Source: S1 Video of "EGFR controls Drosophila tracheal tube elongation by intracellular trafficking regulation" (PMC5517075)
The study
The authors study how the length of the main tube of the embryonic respiratory (tracheal) system, the dorsal trunk, is controlled. They examine EGFR signalling, the apical membrane protein Crumbs (Crb), the luminal chitin deacetylase Serp, and endocytic trafficking, using fixed stainings and live imaging.

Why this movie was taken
It is part of the basic description of Crb in normal development, with no EGFR manipulation. A living embryo carrying a Crb-GFP knock-in allele is seen from the side, with the dorsal trunk in view. The single grey channel is Crb-GFP. Each frame is a maximum projection of 20 planes 0.5 µm apart (63x oil objective, 2x zoom, 950 nm multiphoton excitation), one every 2 min for about 2.5 h, from early stage 14 to stage 15. There is no printed clock or scale bar in the frames supplied. The last frame has tilted black borders, probably from drift correction. Any yellow or red arrows are the authors' marks.

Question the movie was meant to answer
Where is Crb within the dorsal trunk cells, and does its distribution change over this period?

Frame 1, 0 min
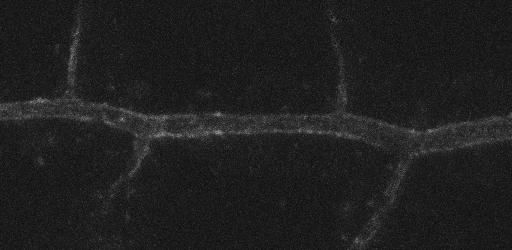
The dorsal trunk is a tube one epithelial cell thick, made when tracheal metameres fuse end to end. Its cells turn their apical membranes inward, toward a lumen that at these stages holds a chitin matrix. From other work, the tube widens and then elongates, and its length depends on apical membrane growth and on matrix modifiers such as Serp. Crb, a transmembrane apical determinant, promotes apical membrane growth. In many epithelia it concentrates in the subapical region, beside the adherens junctions, but it can also occupy the free apical surface facing the lumen. This movie asks which of these domains Crb-GFP occupies as the tube matures, with endogenous Crb tagged and EGFR signalling untouched.

At early stage 14 the trunk is already continuous between neighbouring metameres, and thinner dorsal and ventral-going branches leave it, all lined by Crb. Crb-GFP is weak and grainy over the whole luminal face, with no clear mesh of cell outlines, so much of it probably lies across the free apical membrane. The brighter margins are largely expected where the projection looks along the tube's side walls. A few stronger patches, and one dark spot partly ringed by signal between a dorsal branch and the next ventral one, may be local junctional enrichment, but noise prevents a firm assignment.

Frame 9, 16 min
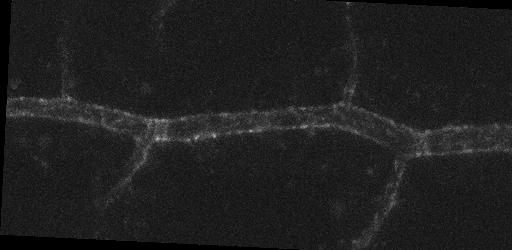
Crb is beginning to gather at particular places on the trunk's apical surface, though most of the luminal face still carries a diffuse, grainy signal. The clearest change is beside the roots of the two ventral-going branches. Crb-GFP forms short transverse bands across the tube there, clear at the left root by about 6 min and at the right one by 8 to 10 min, and both persist. Their narrow, closely paired edges suggest fusion cells, which become ring-shaped as they join metameres (PMC4832058), but no fusion-cell marker confirms this.

Elsewhere the side walls look more beaded, and short oblique lines appear between the left dorsal and ventral branches, modestly supporting the junctional enrichment suspected earlier. Crb may be moving into the subapical region, by trafficking or local retention, but a full cell mesh is still missing.

The left dorsal branch fades while another branch segment comes into view, so embryo rotation or a focal shift is likelier than Crb loss. The trunk is already about 10 to 15% wider than at 0 min, with almost no change in root spacing. Wild-type trunks start to widen at stage 14 (PMC2276865), so the tube is probably expanding while most Crb is still diffuse.

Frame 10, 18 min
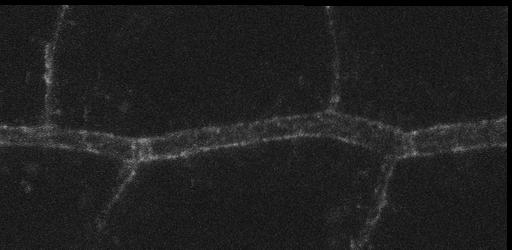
Crb's distribution in the trunk barely changes over these 2 min, but the tissue moves, and this helps settle an earlier question. The left dorsal branch, nearly lost at 16 min, shows strong Crb-GFP again along its upper stretch. Its cells could hardly remake that much apical Crb so fast, so the earlier fade was most likely the branch leaving the imaged depth. Rolling of the embryo or a reset of the imaged depth could bring it back; muscle is an unlikely cause, because twitches start only around stage 16 (PMC3631234). The branch's abrupt bright-to-dim step probably comes from part of it lying at another depth, so it is weak evidence for a real difference between its cells.

The paired transverse bands beside both ventral-going roots survive this shift, as does a short cross-line between the left dorsal and ventral branches. They therefore look like stable Crb accumulations, probably at cell junctions and, for the bands, still consistent with fusion cells. Most trunk cells keep Crb diffuse and grainy across the luminal face, with no continuous junctional mesh. Two minutes are too short to test for further widening.

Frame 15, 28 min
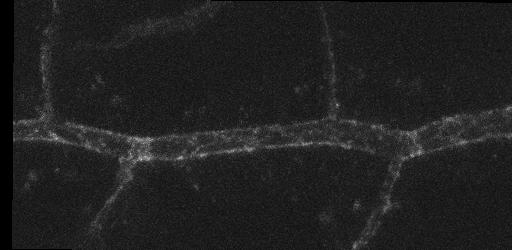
Crb-GFP is becoming more patterned on the trunk's apical surface, gradually rather than in one step. Between the left dorsal and ventral branches, the cross-line seen earlier is joined from about 20 to 24 min by short, shifting segments that partly enclose darker patches. By 28 min several oblique lines cross this stretch, and the central trunk looks more mottled. This fits Crb concentrating near cell junctions while some remains on the free apical membrane, probably through trafficking or selective retention. Without a junction marker, and with few complete outlines, that remains tentative.

The paired bands beside both ventral-going roots persist, still consistent with fusion cells. The trunk keeps widening, by roughly 7 to 8% since 16 min, while root spacing changes by only about 1%, so growth is mainly in girth so far.

The left dorsal branch's bright-to-dim step lasts several frames before evening out, which supports changing depth. A diffuse Crb-positive structure emerging dorsally, probably another epithelium, also suggests the embryo is slowly rolling.

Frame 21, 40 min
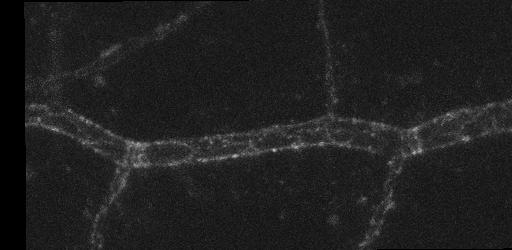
Crb is now marking the outline of individual trunk cells, the best evidence so far for enrichment near junctions. Next to the paired bands at the left ventral-going root, an area of the luminal face darkens from about 30 min. A cross-line bounds its far end by 34 min, and from 36 to 40 min Crb-GFP encloses it as an oval elongated along the tube. This is probably one cell's apical surface, with Crb at its subapical rim and little at its centre. Partial outlines beyond the right root and a cross-line below the right dorsal branch suggest the same change elsewhere, but the central trunk remains grainy, so cells are not changing in step. Redistribution by trafficking or selective retention could explain this, though the movie cannot distinguish them.

The fusion-cell-like bands persist. The trunk is about 10% wider than at 28 min, and the roots are 3 to 4% farther apart, so its cells are adding apical surface as the Crb pattern sharpens. Its left end bends as the left dorsal branch fades again, probably through tissue movement. The dorsal structure sharpens into a slender beaded line, more like a narrow tubule than a broad epithelium.

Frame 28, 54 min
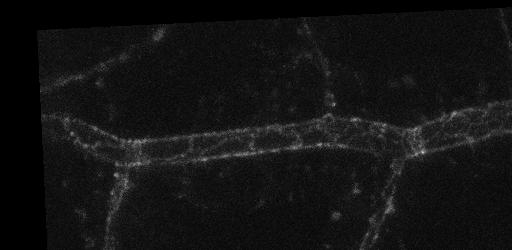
Trunk cells are extending the junction-like Crb pattern into the central stretch, which was still grainy at 40 min. By 44 min, Crb-GFP draws three spaced cross-lines between the left ventral and right dorsal branches, and they are still there at 54 min with darker luminal face between them. Lines that persist while the grain changes are probably cell borders, with Crb held at the subapical rim and less on the free apical membrane. Beyond the right ventral root, oblique lines make a partial mesh from about 48 min, and near the trunk's left end dots join into a curved border by 52 to 54 min. The lower display background at 54 min sharpens contrast, but the cross-lines came first.

The oval's long sides no longer separate from the tube walls, though its far border persists, so slight tube rotation or cell shape change is likelier than Crb loss. The fusion-cell-like bands remain, crisper at the right root. The trunk has widened by a further 6 to 9% while root spacing grew by about 1%; since 0 min it is wider by roughly a third or more. Rolling about its own axis would not change a round tube's width, so this is probably real expansion.

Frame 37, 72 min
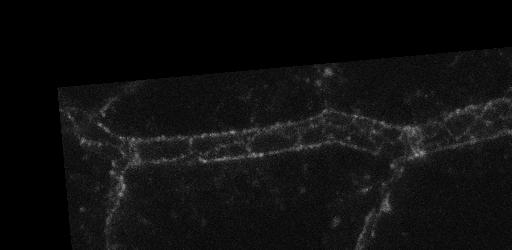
Trunk cells are holding and filling in the junctional Crb pattern. The three central cross-lines become crisper and more continuous by about 60 to 66 min, then dim slightly but stay in place. Oblique segments join them, so by 72 min a rounded outline bounds much of one cell's darker apical face between the second and third lines. Beyond the right ventral root, curved borders enclose several more cells. Lines this stable, meeting at corners, strengthen the reading that Crb is held at the subapical rim, although without a junction marker this remains an inference. Some grain remains on the luminal face, especially between the right dorsal and ventral roots.

The fusion-cell-like bands persist. Their separation and the cross-line spacing hardly change, yet the tube walls move about 8% farther apart, so the trunk widens without clearly lengthening over these 18 min.

The slender dorsal structure shifts toward the trunk's left end, nearly reaching it at 72 min, while the right dorsal branch fades. Continued rolling or tissue sliding is likelier than new growth or Crb loss.

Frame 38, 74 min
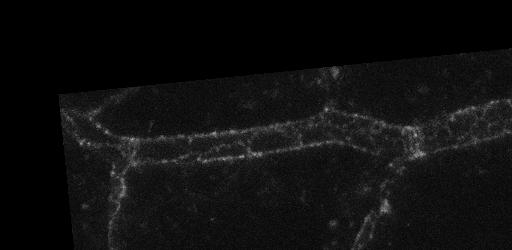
The trunk's Crb pattern is essentially stable over these 2 min. The cell outlined between the second and third central cross-lines keeps its Crb-rich rim and darker apical face, consistent with Crb held at the subapical border. The first cross-line is fainter, but that is within the usual flicker. At the right ventral root, the paired bands stand apart more cleanly across the tube, with a dark strip between them. This supports closely spaced junctional rings, as expected of fusion cells, but still without a marker to prove it.

The main change is positional. At the trunk's left end, the slender dorsal structure now meets the trunk's dorsal wall at a sharp corner, closing the small gap seen at 72 min. The joined lines could suggest a branch, but the structure has slid steadily toward the trunk since about 28 min, and at 28 to 40 min it was visible alongside the left dorsal branch. It is therefore probably a separate tubule at another depth that now overlaps the trunk in the projection. Tissue shift or rolling explains such a rapid change better than new branch growth.

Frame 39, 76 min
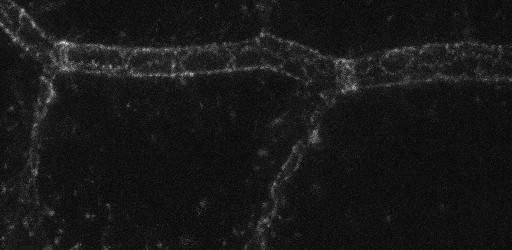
Trunk cells now show the junctional Crb pattern more completely, but probably not because Crb moved in 2 min. The sharpening comes as the field is abruptly re-centred, so a better focal position, or an unrecorded pause, could contribute. The same three central cross-lines remain, with the cell between the second and third now bounded by an almost closed Crb rim around a darker apical face. Beyond the right ventral root, another cell has a nearly complete oval outline. This strengthens the case for Crb at the subapical border, with less on the free apical membrane.

At the left ventral root, the bands resolve into two close parallel lines, as they did at the right root, again consistent with closely spaced fusion-cell junctions. The stretch between the right dorsal and ventral roots stays grainier, so cells still differ. Trunk width and root spacing show no clear change across the re-centring. Only a faint streak of the slender dorsal structure is in view, with no visible link to the trunk, which fits overlap at 74 min rather than attachment.

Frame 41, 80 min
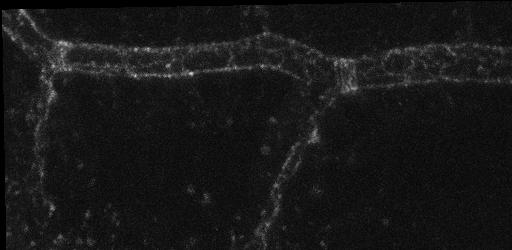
Trunk cells keep their junctional Crb pattern over these 4 min, with no clear further redistribution. The central cross-lines stay in place but are fainter than at 76 min, and the rim around the cell between the second and third is less complete. Its apical face remains dark, so Crb has not visibly spread back across the free membrane. Beads on the ventral wall near the second line brighten, perhaps local Crb clusters at a junction seen edge-on. Beyond the right ventral root, cell outlines persist but are more broken and grainy.

At that root, the bands now show as closely spaced parallel lines across the tube, still consistent with fusion-cell junctions. The left pair is less distinct, so this is not a coordinated change.

The left ventral branch looks narrower, and its lower end resolves into a fork whose thin limb approaches a bright Crb spot already present at 76 min. Tilting or depth change probably explains this better than lumen narrowing or new branching. Trunk width and root spacing remain steady.

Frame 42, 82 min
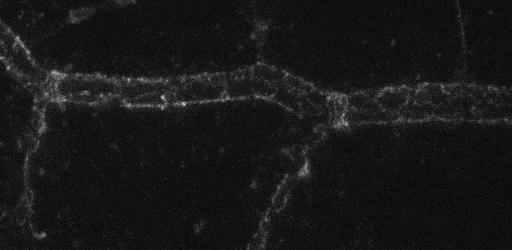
Trunk cells keep the same junctional Crb pattern over these 2 min, and the clearest gain is in how the borders connect. Between the left ventral root and the central cross-lines, a thin oblique Crb line, barely visible at 80 min, now runs across the luminal face. The spot near the ventral wall is joined to that wall by a short line, so it probably sits on a cell border rather than in a free vesicle. Farther left, beads run just inside the ventral wall, consistent with a lengthwise cell border. Beyond the right root, adjoining rounded outlines enclose darker apical faces again, so their broken look at 80 min was probably flicker.

At that root, the bands again read as two lines with a darker gap, still consistent with paired fusion-cell junctions.

The field has been re-centred, bringing dorsal Crb-positive structures into view, including a thin line toward the trunk, perhaps a narrow branch. Trunk width and root spacing do not measurably change.

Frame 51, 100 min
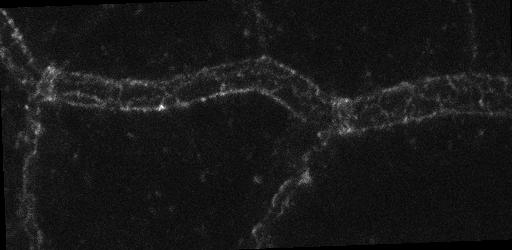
Trunk cells keep consolidating Crb at their borders while the tube itself becomes more sinuous. From about 88 min the stretch between the ventral roots bows dorsally below the right dorsal branch and sags nearer the left root, most clearly at 100 min. A tube lengthening between anchored branches would bend this way. Since 82 min the path along the tube between the roots has grown by about 4%, root spacing by about 2%, and the trunk is a few percent wider. The path is now roughly 16% longer than at 0 min, which makes real elongation likely, although tissue shift or body-wall movement could explain part of the new bend.

Beside the left root, the beads inside the ventral wall join into a continuous Crb line by 100 min. With the wall it bounds a narrow area lengthwise along the tube, probably a cell's apical face seen obliquely. Beyond the right root, borders meet in a mesh across more of the tube. The bright spot merges with the ventral wall by about 92 to 94 min, perhaps through slight tube roll.

The fusion-cell-like bands persist. At 100 min the left pair opens into a tilted, ring-like outline and the right pair blurs, consistent with junctional rings viewed at a changed angle.

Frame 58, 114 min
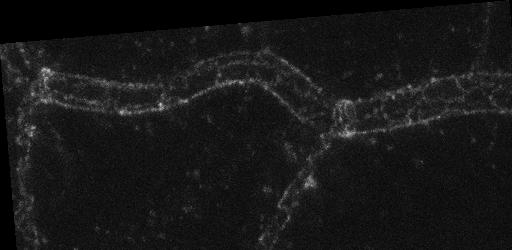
Trunk cells keep Crb at their borders while the tube becomes more sinuous, which now favours real lengthening. The dorsal bow left of the right dorsal branch rises and broadens, most clearly from about 108 min, and the sag nearer the left root deepens. Root spacing grows by only about 1%, so the path along the tube has probably lengthened by a few percent. Still, the second and third central cross-lines stay as far apart as before, and a projection hides bending in depth, so body-wall movement could contribute.

In the bowed stretch, a Crb line running lengthwise inside the dorsal wall becomes distinct from about 104 min and is sharp by 114 min. It probably marks cell borders aligned with the tube axis, seen from a slightly changed angle. Beyond the right root, closed outlines around dark apical faces persist.

At that root, the bands resolve from 104 min into a rounded double line, strengthening the case for two closely spaced fusion-cell rings viewed obliquely.

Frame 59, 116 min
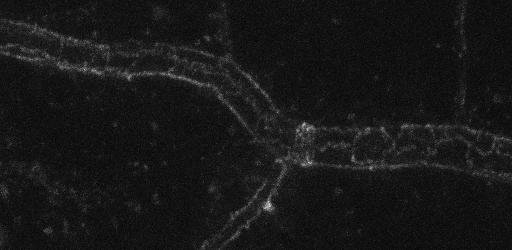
Trunk cells keep Crb at their borders, and beyond the right ventral root they now show it most completely. A closed rim surrounds a dark apical face near that root, and connected borders outline several cells farther along. The field is abruptly re-centred and rotated, so a better viewing angle, or an unrecorded pause, explains this sharpening more easily than 2 min of Crb movement.

The tube's path changes too. The dorsal bow near the right dorsal branch flattens into a shoulder, leaving a steep descent to the right root, which image rotation alone does not seem to explain. The stretches on both sides of that root also look about 10% longer at once, and the trunk beyond it several percent wider. Growth at the earlier pace could not do this in 2 min, so a changed tilt or depth, or missing time, is likelier. The left root is out of view, so root spacing cannot test this.

The lengthwise Crb lines inside both walls persist, with cross-lines between the walls. The right root's bands stand more squarely across the tube, still consistent with fusion-cell rings.

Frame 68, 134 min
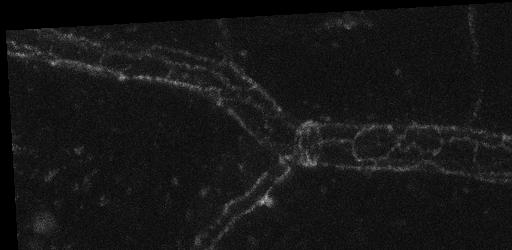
Trunk cells hold Crb at their borders more cleanly than at any earlier point. Beyond the right ventral root, the cell closed at 116 min keeps its position, and its rim becomes thinner, rounder and more continuous by about 132 to 134 min. The neighbour's broken borders join into a second rounded outline, and the luminal faces inside both stay dark. Because this builds over several frames at a steady root position, it supports real subapical enrichment over free apical membrane, whether by trafficking or selective retention, more than the 116 min sharpening did.

At the root, the bands open from about 120 min into an upright oval ring around a darker centre. This fits fusion-cell junctions encircling the lumen, seen slightly obliquely.

Left of that root, lengthwise Crb lines remain distinct in the sloping stretch. The shoulder and steep descent persist for 18 min, so this is a sustained bend rather than a brief movement. The bend does not deepen and the left root is out of view, so lengthening cannot be tested here. Beyond the root the trunk widens by about 8%, and the first outlined cell becomes roughly 10% longer along the tube, which fits continued apical growth, though a slight tilt could add to the cell's length.

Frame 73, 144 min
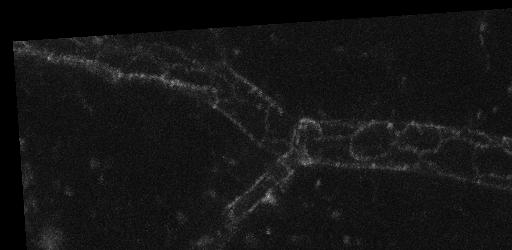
Trunk cells keep Crb at their borders, and the pattern now reaches the steep stretch just left of the right ventral root. A cross-line forms there from about 140 min and by 142 to 144 min spans much of the tube, with dark luminal face beside it. It is probably a cell border with subapical Crb, but a small tilt could also have brought it into view, so new Crb recruitment is not proven.

Beyond the root, the two rounded cells keep their size, position and dark apical faces, though their rims are slightly dimmer and more broken. Such stability points to a maintained Crb distribution, in contrast to the diffuse grain of early stage 14.

The fusion-cell-like ring changes from an oval to an arch with one stronger limb, and the lower ventral branch fades, both consistent with changing depth or tilt rather than Crb loss. The bend persists without clearly deepening, and trunk width stays steady, so these 10 min add no evidence of elongation.

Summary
Dorsal trunk cells form a tube one cell thick, with their apical membranes facing the lumen. From other work, Crb promotes apical membrane growth and helps set tube size. At 0 min, Crb-GFP is mostly diffuse and grainy over the luminal face. By about 6 to 10 min, paired bands mark the trunk beside both ventral-going roots, probably junctions of fusion cells. From 28 to 40 min, partial cell outlines appear, including an oval with a darker centre. By 44 to 76 min, central cross-lines persist and partly enclose dark apical faces, although the stretch between the right dorsal and ventral roots lags. Beyond the right root, outlines connect by 100 min and become cleanest at about 132 to 144 min. Crb thus shifts gradually towards cell borders, by trafficking, selective retention or local turnover. The tube grows meanwhile. It widens from the start, by roughly two-thirds in the central stretch by 114 min and to nearly twice its starting width beyond the right root by 144 min. Between the roots its path lengthens by about 20% by 114 min, with bending from about 88 min. Tilt and body movement may add to the bend, and the jump at the 116 min re-centring is too fast to be growth.

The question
The movie answers partly, but the trend is convincing. Crb lies at the apical side of trunk cells in two apparent pools: diffuse over the free apical membrane, and concentrated at cell borders, probably the subapical region. The balance changes from mainly diffuse at 0 min, through mixed at 40 min, to mainly border-associated at 76 and 144 min. The signal on the luminal face falls from nearly half that of the side walls to about a quarter or less, gradually and without a jump when the display background drops. This agrees with the mesh of subapical Crb described from stage 15 onwards (PMC6283610). Persistence of the same borders for many minutes makes noise or one focal shift an unlikely explanation. Still, changing depth, angle and contrast affect sharpness, there is no junction or apical marker, and projection superimposes the tube's near and far walls. Expansion of the apical surface could also dilute the diffuse pool. The route Crb takes, and any change in its total amount, cannot be determined.

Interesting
1. Probable fusion cells enrich Crb before their neighbours, with bands visible by 6 to 10 min and lasting throughout. Closely spaced junctions could simply concentrate signal, or these cells may sort Crb earlier. The timing is fairly certain, the identity moderately so. Image Crb-GFP with a fusion-cell reporter and E-cadherin, and normalise Crb to junction length.

2. Neighbouring trunk cells reorganise out of step: an oval is outlined at 40 min while the central trunk is grainy, and the right dorsal-to-ventral stretch lags at 76 min. Cells may control Crb trafficking or retention individually. Confidence is moderate, because depth varies. Track single cells with a membrane marker, and use photoconversion or FRAP to compare delivery and retention.

3. The trunk is already widening while Crb is still diffuse, by 16 min, and its path lengthens more as borders become clear. Widening fits the expansion known to begin at stage 14, linked to luminal secretion (PMC2276865), so it may not need border-enriched Crb; lengthening might. Confidence is high for widening, moderate for lengthening, and low for any causal link to Crb. Measure three-dimensional diameter, centreline and cell lengths against body-wall landmarks, then repeat with Crb levels or trafficking altered.

